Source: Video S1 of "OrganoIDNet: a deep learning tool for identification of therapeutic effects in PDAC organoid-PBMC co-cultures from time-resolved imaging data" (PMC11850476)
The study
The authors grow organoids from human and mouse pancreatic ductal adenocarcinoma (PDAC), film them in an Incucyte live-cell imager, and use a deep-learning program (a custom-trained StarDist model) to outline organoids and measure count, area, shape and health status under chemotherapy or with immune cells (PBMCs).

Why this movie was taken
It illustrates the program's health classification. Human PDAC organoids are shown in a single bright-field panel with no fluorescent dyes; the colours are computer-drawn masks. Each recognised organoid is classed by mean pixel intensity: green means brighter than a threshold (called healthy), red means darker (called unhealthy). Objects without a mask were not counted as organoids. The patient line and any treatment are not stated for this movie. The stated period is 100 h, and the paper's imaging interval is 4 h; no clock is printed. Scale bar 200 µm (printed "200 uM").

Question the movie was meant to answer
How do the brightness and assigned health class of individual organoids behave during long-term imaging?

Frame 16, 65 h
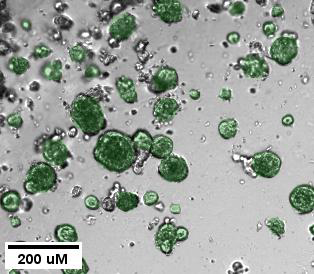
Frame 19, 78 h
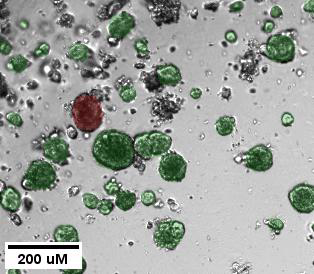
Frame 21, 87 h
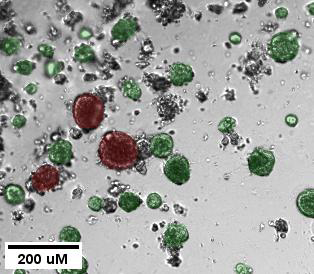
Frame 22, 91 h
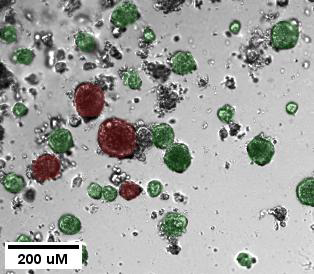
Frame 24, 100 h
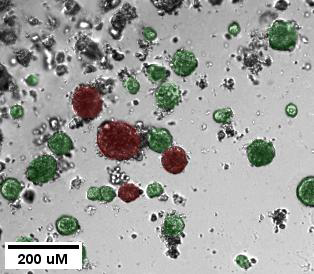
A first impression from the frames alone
An organoid scatters into granules within one interval, stays scattered for about 17 h, then is a rounded sphere again. The organoid is recognised at 70 h. It is a ragged field of dark, refractile granules from 74 to 91 h, then a cohesive rough sphere at 96 and 100 h in the same place. Apoptotic fragments are not expected to re-form a sphere, so many cells probably survived, lost adhesion or rounded up together, then re-adhered and contracted. A defocused view, or an intact core hidden under shed debris that later cleared, could look similar. If real, bright-field fragmentation is not a death endpoint even after many hours.

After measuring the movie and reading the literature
Crumbled organoid "re-forms" only as painted mask
One crumbling tumour organoid seems to scatter and turn back into a sphere, but with the computer-drawn colour removed it stays a ragged clump throughout; the software's rounded outline dropped out for five frames and came back.

No death dye, nuclear label or z-stack exists for this movie, so whether cells survived cannot be tested. What can be tested is whether the organoid scattered suddenly and became a sphere again. For the single object in question, it did not.

The mask sequence is real: green through frame 17, none in frames 18-22, green again in 23-24. But the mask is a smooth translucent fill that leaves the red channel almost linearly related to the image beneath. Seen without colour, the object is granular and shedding by frames 12-17, and gaps open gradually afterwards rather than in one step. At frames 23-24 the "sphere" is the same ragged clump with the same outlying granules. Those frames give the two best neighbouring matches of 13 pairs: 0.87 and 0.90 after overlay removal (random positions at most 0.52), and 0.86 and 0.91 in the raw red channel. At the main threshold, footprint is 787, 823 and 806 pixels and solidity 0.74, 0.78 and 0.74 across the supposed re-formation.

Some measurements go the other way. Stricter thresholds show footprint and solidity rising at frame 23 and largely falling back at 24, and gaps inside the outline shrink from 16% to 10% of its area. Slight settling or a focus change is therefore likely. It is not contraction: the footprint does not shrink, and the upper-right gap stays far more open than at frame 17. Solidity detects a small neighbour's true collapse, 0.93 to 0.76, but is noisy on large organoids.

Mask return on a still-ragged clump was seen in 3 of 7 ragged or collapsed objects followed in this movie, including the target; 3 stayed unmasked and 1 was masked only while it looked rounder. The large clump in Video S5 did not regain its mask (0 of 1). No re-formation was noticed in the four other movies, viewed but not exhaustively searched.

I conclude, at about 93%, that the apparent re-formation is intermittent segmentation of one disintegrating organoid. That a small shape or focus change tips the detector is inferred.

The paper says disintegrated structures are not recognised, which covers the loss of the mask; neither the passages read nor figures 2-6, 8 and 10 show its return. OrBITS had already warned that bright-field counts include dead organoids. What remains is a minor caution: in this movie, one broken-up organoid is painted "healthy" at 96-100 h. This is an artefact, not new biology.

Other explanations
1) True scattering, survival and re-aggregation into a sphere, about 2%. For: coloured appearance; slight gap infilling at frames 23-24. Against: ragged granular edge remains, no contraction, highest frame-to-frame match at the claimed event.
2) Intact core hidden by debris that later clears, about 3%. For: dense dark core within a granular rim. Against: outlying granules remain at frames 23-24.
3) Focus change as the whole cause, about 2%; as a contributor to the detector flip it is plausible and compatible with the main explanation. For: frame-to-frame sharpness varies; gap infilling. Against: ragged edge and neighbouring debris resolved in all frames.
4) A different organoid moved in, under 1%. Against: frames 22 and 24 correlate at 0.86.
5) Spliced or repeated frames, under 1%. Against: all consecutive frames differ, mean absolute difference 16.5-36.5.

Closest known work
Nearest opened: PMC10060271 (OrBITS; passages). Same: bright-field organoid counts can include dead objects, and debris may give false positives. Differs: does not, in the passages read, describe a mask leaving and returning on one object.
PMC9645660 (OrganoID; opened, passages). Same: segmentation and tracking of pancreatic organoids in bright field. Differs: reports that debris is avoided and 4.2% false positives on bubbles; nothing read on mask dropout.
PMC11850476 (source; opened, passages): same movie; states non-recognition of disintegrated structures.
PMC6170572 (anastasis review; search result only, not opened): recovery of dying cells; not relevant without re-formation.
LEFT AS NEW: nothing biological; only the detail that the mask returns on a still-ragged clump in this movie.

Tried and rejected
Circularity was too noisy on larger intact organoids to decide anything. The automatic mask-gap screen gave 65 candidates of mixed match, unverified, so it is not used as a flicker rate; seven clumps were followed by eye and timeline instead. My earlier statement that the gap change leaves footprint and solidity unaltered held only at the main threshold and is withdrawn. Searches for organoid re-aggregation and recovery from apoptosis gave no matching case.

